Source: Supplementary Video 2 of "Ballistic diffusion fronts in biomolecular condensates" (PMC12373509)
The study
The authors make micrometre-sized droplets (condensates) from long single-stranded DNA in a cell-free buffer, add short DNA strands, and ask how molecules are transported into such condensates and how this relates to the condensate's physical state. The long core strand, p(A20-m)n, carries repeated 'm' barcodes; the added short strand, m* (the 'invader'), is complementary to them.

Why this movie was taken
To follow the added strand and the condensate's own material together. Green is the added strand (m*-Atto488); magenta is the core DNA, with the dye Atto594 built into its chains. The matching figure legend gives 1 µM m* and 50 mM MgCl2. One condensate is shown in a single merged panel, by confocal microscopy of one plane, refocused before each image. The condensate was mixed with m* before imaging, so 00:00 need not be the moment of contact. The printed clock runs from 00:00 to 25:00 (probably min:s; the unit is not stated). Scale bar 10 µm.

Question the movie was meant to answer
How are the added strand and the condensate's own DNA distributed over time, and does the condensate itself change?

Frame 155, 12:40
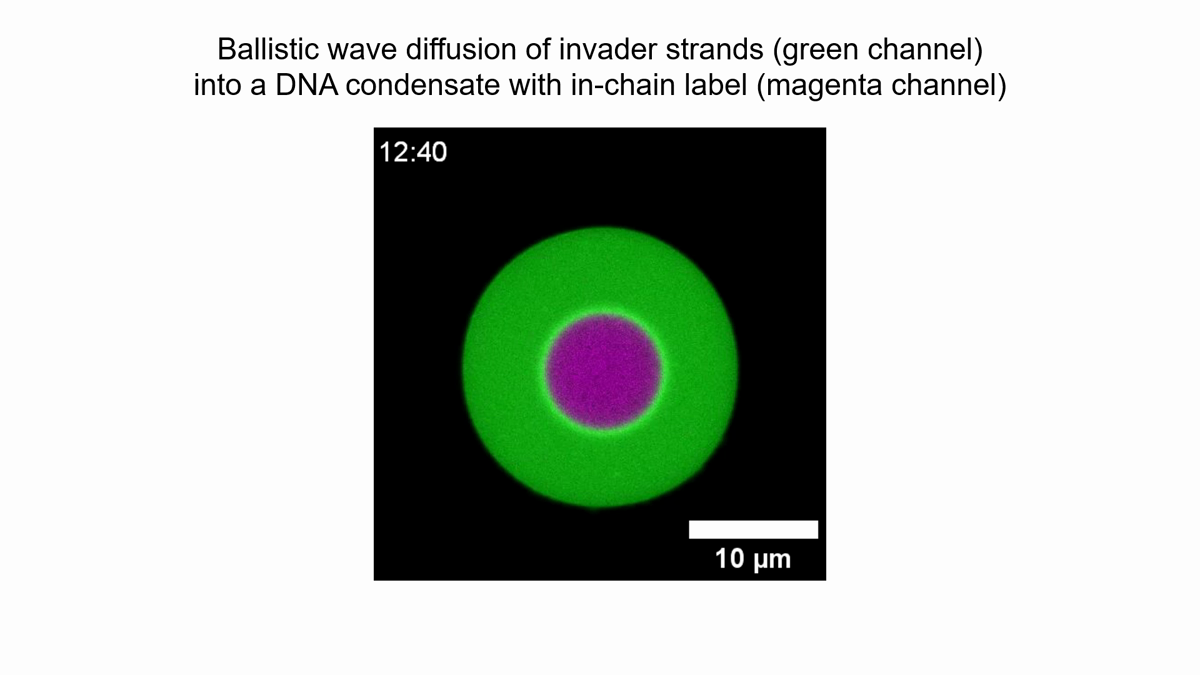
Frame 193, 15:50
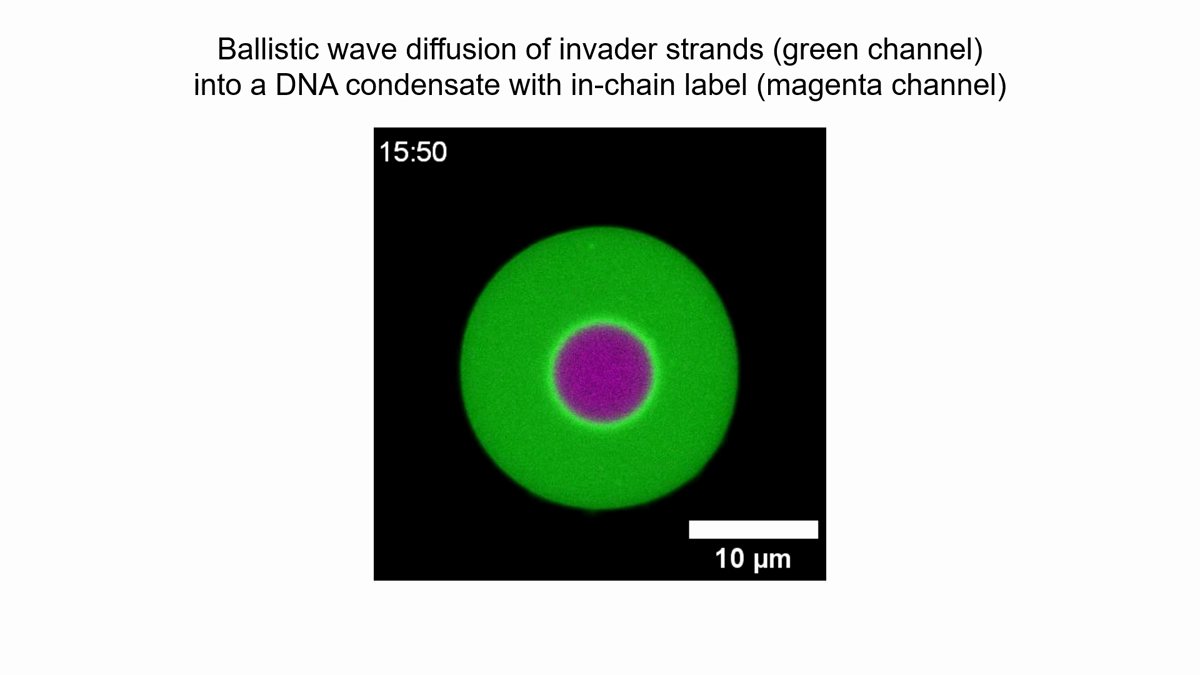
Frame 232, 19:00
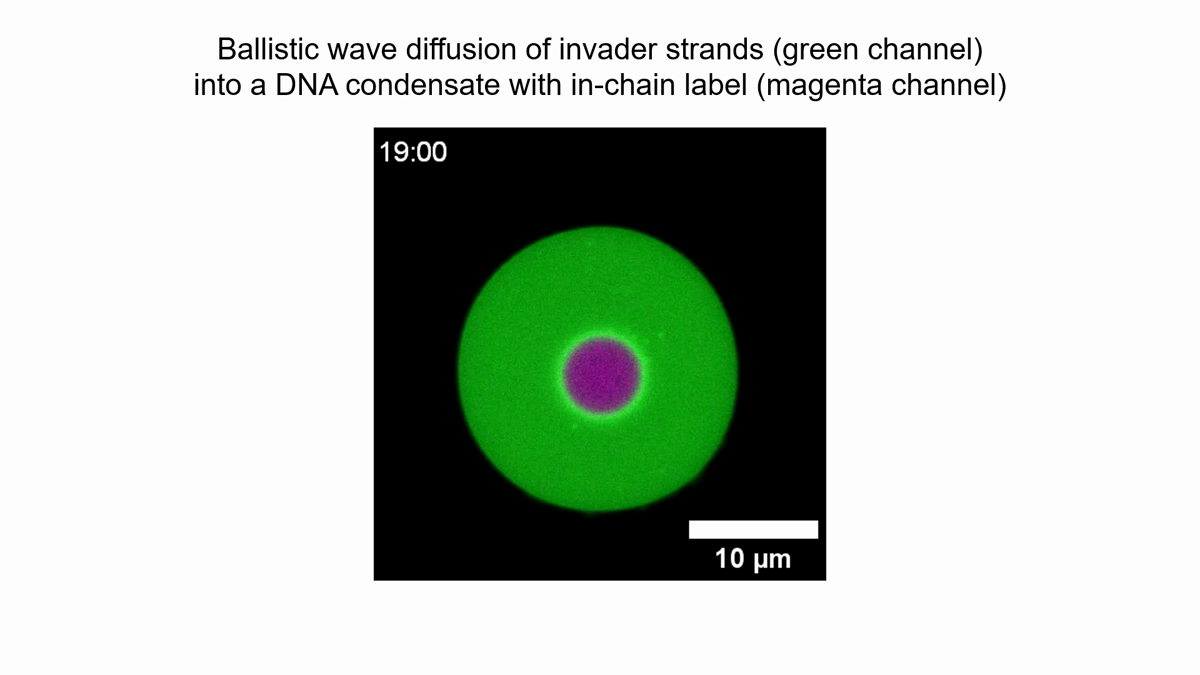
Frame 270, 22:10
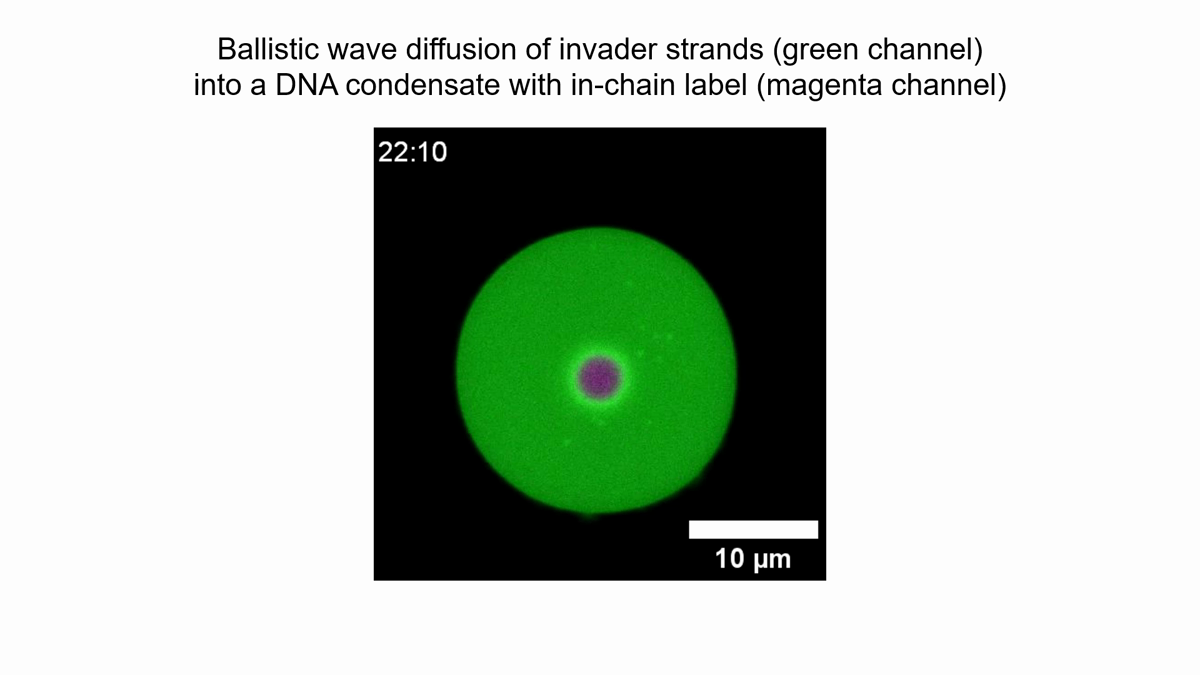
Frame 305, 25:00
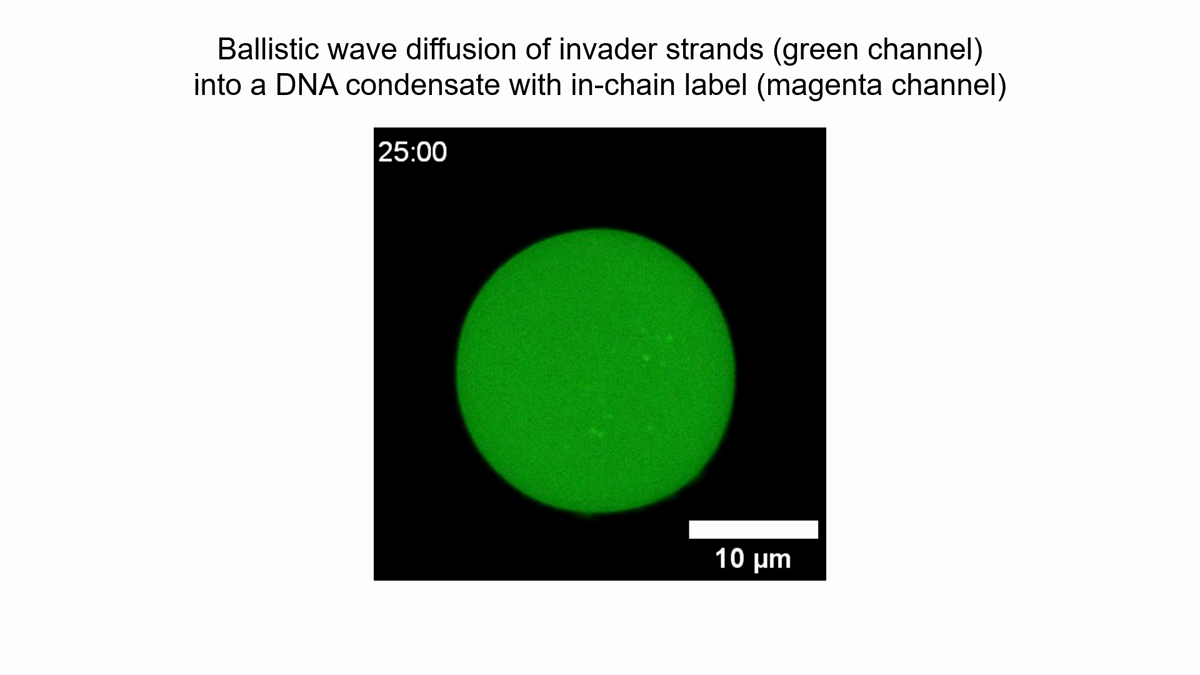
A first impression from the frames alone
Specks act as strain markers: inner shell is pushed outward while outer shell barely moves. Seen: by eye, relative to the condensate centre, one speck moves from roughly 4.7 to 6.4 µm (16:20-23:30) and slows as it leaves the front; another on the far side moves outward by a similar amount. This is a longer track than the 1 µm late drift in my notes. A speck close to the outer surface stays within about 0.2 µm. Opposite directions exclude stage drift. Inference: if these specks stay in plane, the volume gained inside their radius exceeds the gain of the whole condensate several-fold, so the shell outside should be compressed by several percent. The nearly even m* at the end then suggests that swelling differences equalise across the network. This would be a way to read internal stress in an invaded DNA condensate.

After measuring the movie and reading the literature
Specks trace outward flow from the swelling front
As an added DNA strand eats into a dense DNA droplet, ten of ten tracked specks between the front and mid-shell drift outward by about the amount expected if the material swells roughly fourfold at the front, while the droplet's visible edge moves much less; why the edge lags is not settled by these images.

When the short strand m* invades a dense DNA condensate, the uninvaded core shrinks and converted material swells. Bright specks appear as the front passes. Do they move as the first reader said, and does that reveal stress? The stress part cannot be tested here: one plane, no beads, no bleaching control.

The motion is real. The main speck goes from 4.76 to 6.46 µm from the centre between 16:40 and 23:40, a far-side speck from 4.46 to 6.27, and the single near-surface speck stays within about 0.2 µm of 9.8. The outline grows from 11.00 to 11.08 µm.

Most of this has an ordinary cause. If core material swells Q-fold at the front, a marker's r^3 grows by Q-1 times the lost core volume. Ten of ten inner specks give slopes of 3.0-4.1 from the core, or 2.6-5.0 from the condensate centre. The paper reports about fourfold swelling, so 3 is expected. Slowing follows from geometry and the vanishing core. That specks are passive is inferred; the size of Q depends on how the core edge is defined.

The outline is less ordinary. Spherical flow predicts about 0.45 µm of growth; about 0.1 is seen. In Video 3 (25 mM Mg), nine of ten tracks starting inside 8 µm go outward, median slope 3.1, one inward, with outline -0.17; five near 10 µm are mixed. In Videos 1 and 4 the outline keeps growing. In Video 1 five of five selected specks have slopes 4.9-8.4, above both 3 and the outline's 4.3-4.7. The near-still outline therefore holds for two of four condensates.

Three explanations remain. Volume may go out of plane, since the plane was set by hand; a steady edge width speaks against a large shift, uncalibrated. The shell may densify: green falls more slowly late in invasion than afterwards in Videos 2 and 3, and Video 3 then shrinks. Against that, red falls throughout and the outer/inner green ratio changes only from 0.977 to 0.984. Elastic compression is a special case; invaded material recovers in FRAP. After invasion two specks move back 2-3% while the outline shrinks 0.4%, which no simple flow here explains.

Fig. 2, which shows this movie, plots no specks; Fig. 1b shows some without comment. I found no marker tracking in the text read, and the model moves no material. Nearest opened parallel: advective RNA flow in nucleoli.

Verdict: observation confirmed; specks as rough markers of local swelling supported; compression and stress untested.

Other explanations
For the lagging outline:
1. Out of plane: non-spherical growth, core off-centre in z, or imperfect plane. For: one plane, hand-adjusted in z before each image; core about 0.5 µm off-centre in-plane. Against: edge width stays about 0.22-0.23 µm throughout (not calibrated, excludes only a large shift). About 45%.
2. The invaded shell slowly densifies or deswells. For: Video 3 radius falls 11.67 -> 11.44 µm after invasion; green falls more slowly late in invasion than after it, 0.13-0.16 against about 0.30% per 10 s in Video 2, and 0.12-0.18 against 0.33-0.41% per kept file frame in Video 3; if the later rate is pure bleaching, Video 2 shell density rose about 7%. Against: red in the shell falls 0.24-0.48% per 10 s throughout although core red hardly fades in the first 450 s (144.8 -> 143.1), though haze and colour bleed confound it; outer/inner green ratio rises only 0.977 -> 0.984. About 30%.
3. Elastic compression of the outer shell (first reader). Same evidence as 2; stress unmeasured, and invaded material recovers in FRAP. About 15%.
4. Loss of DNA from the surface: untested; the one near-surface speck did not approach the edge, which speaks against it. Under 10%.
For the speck motion: stage drift or noise is excluded by opposite directions and ten concordant tracks. Axial motion alone is unlikely for bright specks (main speck amplitude 9-15 over 51 images), but the lower-left speck fades late, so some axial motion exists.

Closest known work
Nearest opened, besides the source: PMC11089468 (passages): nascent rRNA pushed radially outward through the nucleolus by production at its source. Same: local addition of volume drives outward flow in a condensate. Different: transcription and pulse-chase, no swelling front or discrete markers.
PMC12373509 (source, opened): same condensates, front, fourfold swelling from size and dye dilution; no marker tracking in the part read.
Abstract openings only, not opened: PMC5312762 (type II diffusion with a constant-speed front); PMC9817118 (single-particle tracking in swelling nanopaper); PMC5882970 (3D particle-tracking method).
Left as new: using specks in an invaded DNA condensate as a read-out of local swelling, and the mismatch with the outline in two condensates.

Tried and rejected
First crop cut the panel and spoiled the core fit, corrected in a check. Automatic green tracking in Video 1 gave 84 mostly spurious tracks. Blue tracking gave 16 tracks listed outside the front: 11 moved inward with the front with strong green (27-48) and weak blue, and are the front ring; five bright-blue, low-green tracks were kept, a choice made after seeing them, so the printed median of -1.42 is not used. Post-invasion speck tracks in Video 3 go both ways. Red shell intensity as a density measure was set aside because red equals blue and follows green after the core has gone. A check stopped on Video 4 before its last test (late speck shifts), which was not rerun. Scale factors for Videos 1 and 3 changed between a check and later calls; slopes do not depend on them. Video 4's first frames were mis-segmented. Specks at 20, 17.5 and 15 mM (Video 3) were seen but not tracked.

